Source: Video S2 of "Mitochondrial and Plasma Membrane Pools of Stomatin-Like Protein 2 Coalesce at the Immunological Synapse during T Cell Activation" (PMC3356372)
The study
The authors examine where SLP-2, a protein known mainly from mitochondria, is located in human and mouse T cells, and whether its location changes when T cells are activated through the T cell receptor.

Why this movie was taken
It is a photobleaching test of SLP-2 mobility, made as a pair with a movie of a cell stimulated with the anti-CD3 antibody OKT3. By its caption, this one is the non-stimulated condition. A live Jurkat T cell (human T cell line) stably expressing full-length SLP-2 tagged with gfp (green) sits on a polylysine-coated glass-bottom dish under a confocal microscope. Single panel. Forty images were taken over 375 s, three of them before bleaching; the area marked by the red arrow was then bleached with 100% laser power for 3 s. The arrow is already drawn in the first frame. No clock or scale bar is visible in the frames supplied.

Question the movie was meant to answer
In a T cell that has not been stimulated, what happens to the SLP-2-gfp signal in the bleached area during the minutes after bleaching?

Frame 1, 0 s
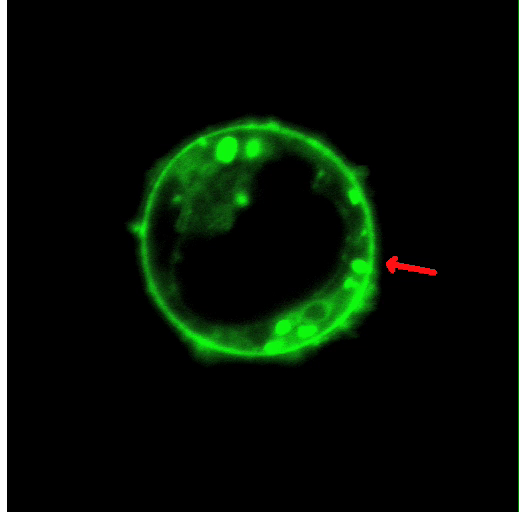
This resting Jurkat T cell holds SLP-2-gfp in at least two pools: a thin, continuous layer along the cell surface and several intensely bright bodies in the cytoplasm. SLP-2 belongs to the stomatin/prohibitin/flotillin family, whose members oligomerise and organise membrane microdomains. In other work it is found mostly at the mitochondrial inner membrane, where it binds cardiolipin and forms domains with prohibitins (PMC5487072). The unbroken rim suggests that tagged protein lines the plasma membrane all round, including short surface projections, but it is not even: the membrane on the arrow side is about a quarter or more brighter than the opposite side, most of all where projections and bright bodies crowd together. The bright bodies, several pressed against the membrane, could be mitochondrial clusters, vesicles or protein aggregates from overexpression; without a second marker they cannot be told apart. A weaker haze fills the cytoplasm, while the large unlabelled region is probably the nucleus, which squeezes the cytoplasm into a narrow band.

The cell is round, with no obvious spreading and no compact cap of SLP-2, as expected without receptor stimulation. Bleaching has not happened yet: the body beside the arrow and the adjoining membrane are still bright. The laser will destroy fluorescence there, so any return must come from unbleached SLP-2-gfp moving in, by diffusion or by transport of whole compartments. Little return would mean the protein is held in place or has no connected supply.

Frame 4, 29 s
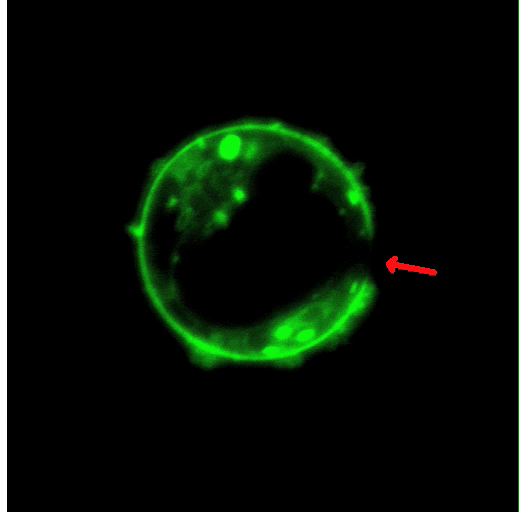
The laser has now destroyed SLP-2-gfp fluorescence in one sector of the cell, leaving a dark stretch of membrane next to the arrow, about 2.6 µm long if the cell is of usual size. At its centre the rim keeps under about 5% of its earlier brightness. The membrane there is presumably intact, and SLP-2 should still be present but invisible. The bright body beside it and the local cytoplasmic haze, all still there at 19 s, are gone too, so the bleach hit every pool through this narrow band of cytoplasm. On the flank with the projections the gap ends abruptly at bright membrane; on the other flank the rim brightens gradually away from the gap. That slope could be the edge of the laser beam or unbleached protein already spreading in. The far rim is undiminished, so most of the surface pool remains as a supply, but a single early image cannot separate slow diffusion from immobility.

Away from the bleach, some bodies change: the smaller of the two at the far pole faded progressively, starting before the pulse, while another sharpened beside the nucleus. They are probably drifting through the focal plane, so a bright body reappearing in the gap later could mean transport rather than diffusion along the membrane.

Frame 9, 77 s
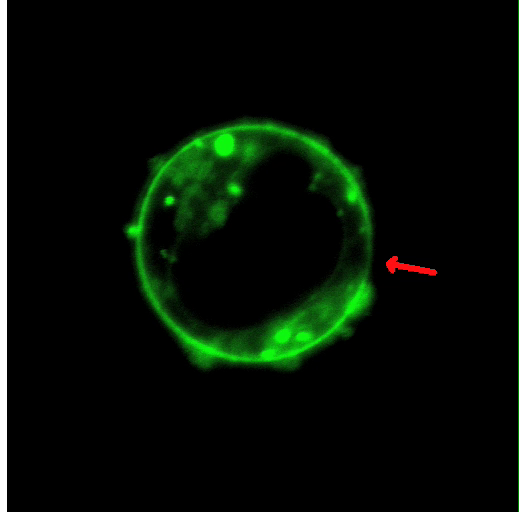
SLP-2-gfp is moving back into the bleached sector, so part of the surface pool in this unstimulated cell is mobile. At 38 s the membrane at the gap centre is only just detectable, at about a tenth of its earlier brightness; a thin rim clearly bridges the gap by 48–58 s, and by 77 s it has regained nearly a third. The edges of the gap lead and its centre lags, while the flank away from the projections dims, as expected if neighbouring membrane supplies the protein, although a body drifting out of focus there may add to the dimming. Because the gap fills as a smooth layer without spots arriving, lateral diffusion along the plasma membrane, including membrane above and below the focal plane, is the likeliest route. Refilling over tens of seconds fits a membrane-bound protein; free cytosolic gfp would normally even out within seconds.

The cytoplasmic haze also returns weakly, to less than a third of its earlier level, with a faint line along the nuclear border that could be nuclear envelope or ER, so exchange from inside may contribute. The bleached bright body has not reappeared, suggesting that it is a separate compartment or holds its protein more tightly. Other bodies still brighten and fade in place, so its drifting out of focus remains possible.

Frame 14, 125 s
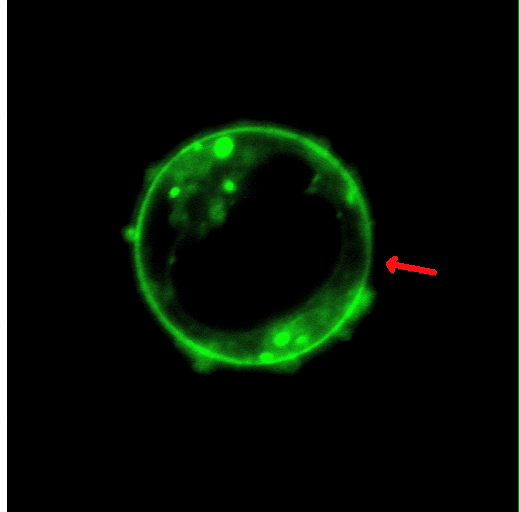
SLP-2-gfp continues to enter the bleached membrane, but more slowly than in the first tens of seconds. The rim beside the arrow is now a smoother, somewhat brighter line, yet still weaker than the membrane on the opposite side. Slowing is expected for lateral diffusion: as unbleached protein mixes with bleached protein, the concentration difference driving net inflow shrinks. A fraction held in oligomers or anchored complexes could also limit recovery, and the two cannot be separated until the signal levels off.

The bleached bright body is still missing, and no compartment has travelled into the gap, so the membrane is not being refilled by visible carriers. The large body and the group at the lower pole stay nearly in place, while one small body opposite the bleach shifts slightly, fades and brightens again, probably by moving through focus. Limited exchange between the bodies and the surface pool therefore remains plausible, but unproven.

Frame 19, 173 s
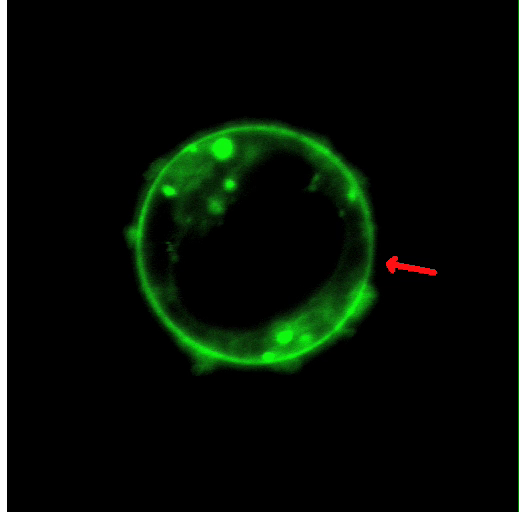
The surface pool of SLP-2-gfp now refills only slowly. The membrane beside the arrow stays continuous and creeps up only slightly, from about 40% of its pre-bleach brightness at 125 s to just under 45%, still only a little over half as bright as the rim on the opposite side. The slow creep is expected if mobile protein spreads along the membrane and its gradient flattens. The deficit is large, and could be a slowly exchanging, perhaps oligomeric or anchored fraction, or simply mixing that is far from complete across so wide a sector. In epithelial A431 cells the related protein stomatin recovers to about 59% with a half-time near 27 s, and more fully when it cannot oligomerise (PMC5456319), so partial return would not be unusual for this family.

The bright bodies behave differently. None enters the gap, and the bleached one has not returned. On the far side, one body shifts toward the plasma membrane, while another beside the nucleus sharpens until about 154 s and then blurs again, probably by moving through focus. These compartments jiggle locally, with no sign that they deliver SLP-2 to the bleached membrane.

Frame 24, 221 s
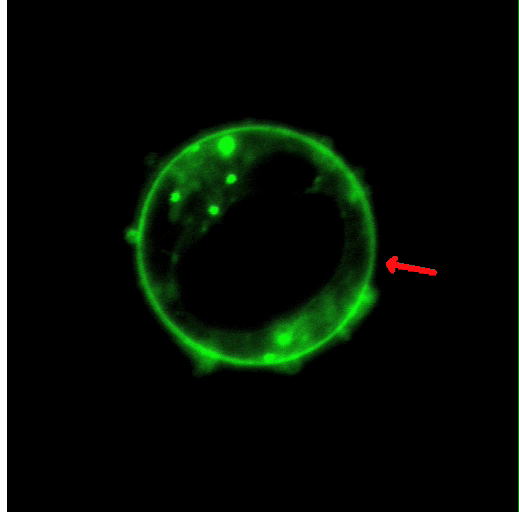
SLP-2-gfp is still entering the bleached membrane, but slowly: the rim beside the arrow rises from just under 45% to about half of its pre-bleach brightness over this interval, and remains about two-thirds as bright as the opposite rim. Because this stretch began brighter than the opposite rim, comparing the two sides understates how much is still missing. Imaging itself is not the cause, since the opposite rim has kept nearly all of its brightness. More than three minutes after the pulse, the deficit may mean a slowly exchanging fraction, perhaps oligomeric or anchored, but a continuing rise also fits slow mixing from more distant membrane.

The bright bodies still do not feed the gap. One drifts slowly inward from the membrane opposite the bleach, reversing its earlier shift, so it is not stably docked there. Between 192 and 202 s, a blurred body beside the nucleus becomes compact while a spot at the membrane next to the bleached sector and a small one at the lower pole fade. Such simultaneous changes across the cell suggest a slight focus shift or cell tilt, rather than SLP-2 gathering at one body and leaving others.

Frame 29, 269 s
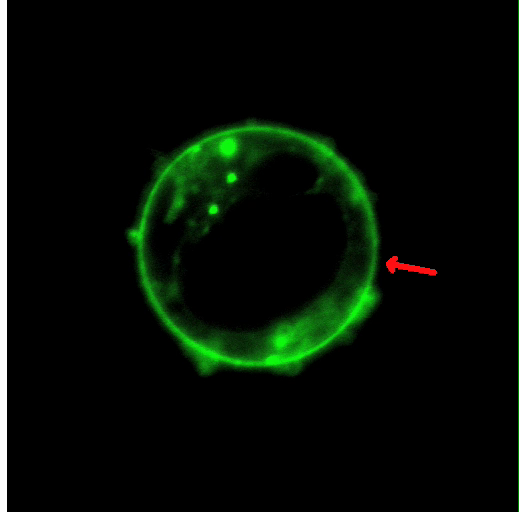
The surface pool of SLP-2-gfp is now nearly steady: the membrane beside the arrow is continuous and has gained only a few per cent since 221 s, reaching a little over half of its pre-bleach brightness and about two-thirds of the opposite rim. Four minutes after the pulse, part of the surface SLP-2 has clearly exchanged, but almost half of the signal is missing. That could be a substantial slowly exchanging fraction or slow diffusion across a wide gap; such a gentle late rise does not separate them.

The cytoplasmic haze in the bleached sector has regained only about 40% of its own earlier level and is weaker than in the cytoplasm next to it. Freely soluble protein would have evened out long ago, so much of the haze is probably bound to organelles or membranes that exchange slowly with their neighbours.

On the far side, the small body moves back and forth along a faint elongated structure until 260 s; by 269 s the compact spot is gone and a dim rod about 2 µm long (if the cell is of usual size) remains. The spot probably left focus. The rod could be a mitochondrion, consistent with SLP-2's known location, but needs a marker. No body enters the bleached sector.

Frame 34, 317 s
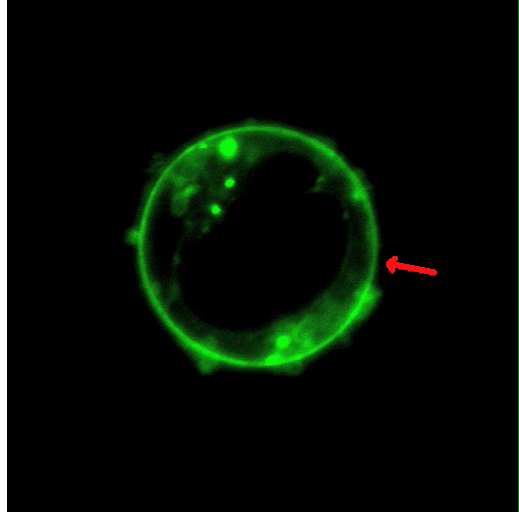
The surface pool of SLP-2-gfp stays nearly steady: the membrane beside the arrow remains continuous at about 55% of its pre-bleach brightness nearly five minutes after the pulse, a gain of only a few per cent at most over this interval. No bright body enters the bleached sector, so local exchange along the membrane remains the best explanation for the earlier recovery.

The clearest change is in the rod-like compartment on the far side. A compact spot is visible on it again from 279 to 298 s, which supports the earlier idea that the spot had left focus rather than lost its protein, although it returns dimmer and farther from the membrane and could be another body. The spot then softens, and by 317 s the rod has become a shorter, bent, hook-like shape. A flexible mitochondrion bending or turning through the focal plane could do this, but so could another tubular organelle or two overlapping compartments. The two compact bodies beside the nucleus shift only slightly, and nearby surface projections change shape, so this resting cell remains active without visibly gathering SLP-2 into a cap.

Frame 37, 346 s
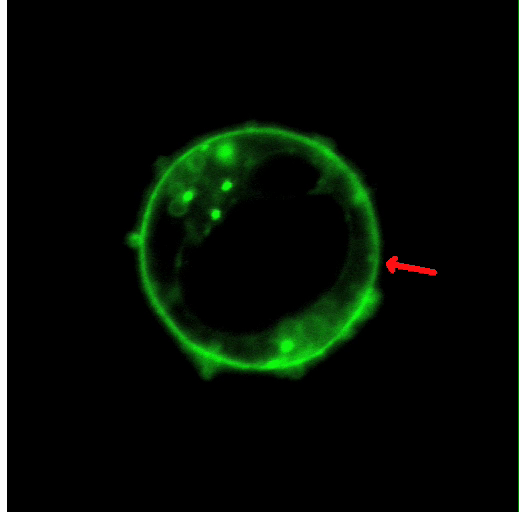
The surface pool of SLP-2-gfp is steady: the membrane beside the arrow is continuous, at a little under 60% of its pre-bleach brightness. A faint spot appears just inside this membrane by 346 s, the first compartment seen in the bleached sector. It is far dimmer than the bleached body, lies a little away from where that body was and comes long after the rim refilled, so it did not supply the recovery.

On the far side, the hook-like compartment opens into a ring with a dark interior, clear by 337 s and roughly 1 µm across if the cell is of usual size, while the compact spot beside it sharpens by 346 s. This weakens the earlier suggestion of a simple rod-shaped mitochondrion: SLP-2-gfp may line a vesicle with a bright body attached, although a curled or doughnut-shaped mitochondrion is also possible. A fainter ring nearby hints at more such compartments.

As the spot sharpens, the large body near the membrane softens, and a faint line across the dark region, barely detectable before, becomes clearer; it may be a nuclear fold or the nuclear edge beside a vacuole. Such widespread changes suggest a small focus shift or cell tilt, so the ring was probably revealed rather than newly formed.

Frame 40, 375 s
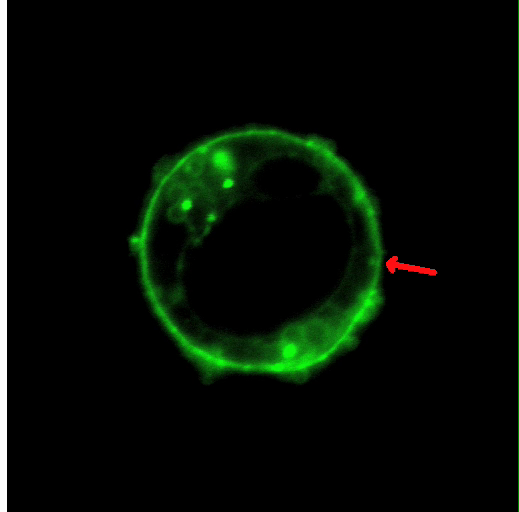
The movie ends with the surface pool of SLP-2-gfp only partly restored: the membrane beside the arrow is continuous and steady, at about 55–60% of its pre-bleach brightness and roughly three-quarters of the opposite rim. In this unstimulated cell, SLP-2-gfp therefore re-entered the bleached membrane with a half-time of about 60–75 s, consistent with a mobile pool spreading laterally. The missing signal does not by itself prove an immobile fraction: slow diffusion, of order 0.01–0.02 µm² per second if the cell is of usual size, would leave the gap nearly as dim at this time. That is much slower than a lipid-binding protein domain at the plasma membrane of other cells, about 0.1–0.2 (PMC6164371), so SLP-2 may move in oligomers or bind transiently.

The bright bleached body has not returned. The faint spot against the membrane near the arrow persists, but it is too weak to explain the recovery.

On the far side, the ring persists with its bright body attached, and round outlines also emerge in the lower-pole haze. This supports the idea that part of the haze is SLP-2-gfp on or around organelles, perhaps vesicles or swollen mitochondria. One body beside the nucleus dims by 375 s while others stay bright, probably because it is leaving focus.

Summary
In this resting Jurkat cell, SLP-2-gfp occupies a continuous surface layer, several bright cytoplasmic bodies and a weaker haze. At 0 s the layer surrounds the cell, brighter on the arrow side but without a compact cap. Between 19 and 29 s the laser destroys fluorescence in one sector, including its membrane, a bright body and nearby haze. Unbleached protein then refills the membrane slowly: at the gap centre the rim is about a tenth of its pre-bleach brightness at 38 s, nearly a third at 77 s, 40% at 125 s, half at 221 s and 55–60% from about 317 s to 375 s, with a half-time of about 60–75 s. The gap fills smoothly, edges first, while one flank dims and no carriers arrive. This favours lateral diffusion from adjoining membrane, including membrane outside the focal plane, although exchange from inside could contribute. As bleached and unbleached protein mix, the gradient flattens and net inflow slows. The bleached body does not return, so it probably exchanges slowly or left focus. Elsewhere, bodies jiggle and pass through focus, and ring-like compartments appear on the far side by 337 s. No cap forms.

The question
The SLP-2-gfp signal returns to the bleached membrane, but gradually and only in part: a little over half of the earlier brightness is back after almost six minutes. The movie answers this clearly for one cell: compare the bright sector at 0 s, the dark gap at 29 s, the thin bridge at 48–58 s, the continuous but dim rim at 77 s and the nearly steady rim from 269 to 375 s. The opposite rim stays almost constant, so imaging bleach does not explain the deficit, and it began dimmer than the bleached stretch, so comparing the two sides makes recovery look fuller than it is. The bright body does not visibly recover, and the haze recovers only partly. The movie does not fix the mobile fraction, because slow diffusion of nearly all the protein fits almost as well as a faster pool with an immobile remainder; display scaling and focus drift add uncertainty. Whether stimulation changes mobility needs many cells: in the paired OKT3 cell the bleached region stays mostly dark, at about a fifth to a quarter of its earlier signal, but that cell has no comparable smooth rim and moves during the recording.

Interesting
1. The surface pool refills, but the bleached body does not. The bodies may hold SLP-2 in aggregates or closed compartments. Confidence is moderate, because focus drift could hide a body. Bleaching single bodies with three-dimensional imaging, and repeating with SLP-2 tagged at its own gene, would test this and check for overexpression.

2. SLP-2-gfp outlines rings, one with a bright body attached at 375 s. A round outline in the lower-pole cytoplasm at 0 s suggests that such compartments existed before bleaching. They could be vesicles or swollen or doughnut-shaped mitochondria. I am confident of the rings but not their identity; mitochondrial, endosomal and lysosomal markers would tell.

3. The membrane on the flank where projections gather stays thick and bright throughout, with a sharp step to the dim bleached membrane beside it even at 375 s. SLP-2 may be concentrated and held there, or folded membrane may simply add signal. The second seems likelier; the ratio to a uniform membrane dye, with actin labelled, would decide. Related stomatin becomes more mobile when actin is disrupted (PMC5456319), so repeating the bleach after actin disruption would test whether the cortex holds SLP-2 too.

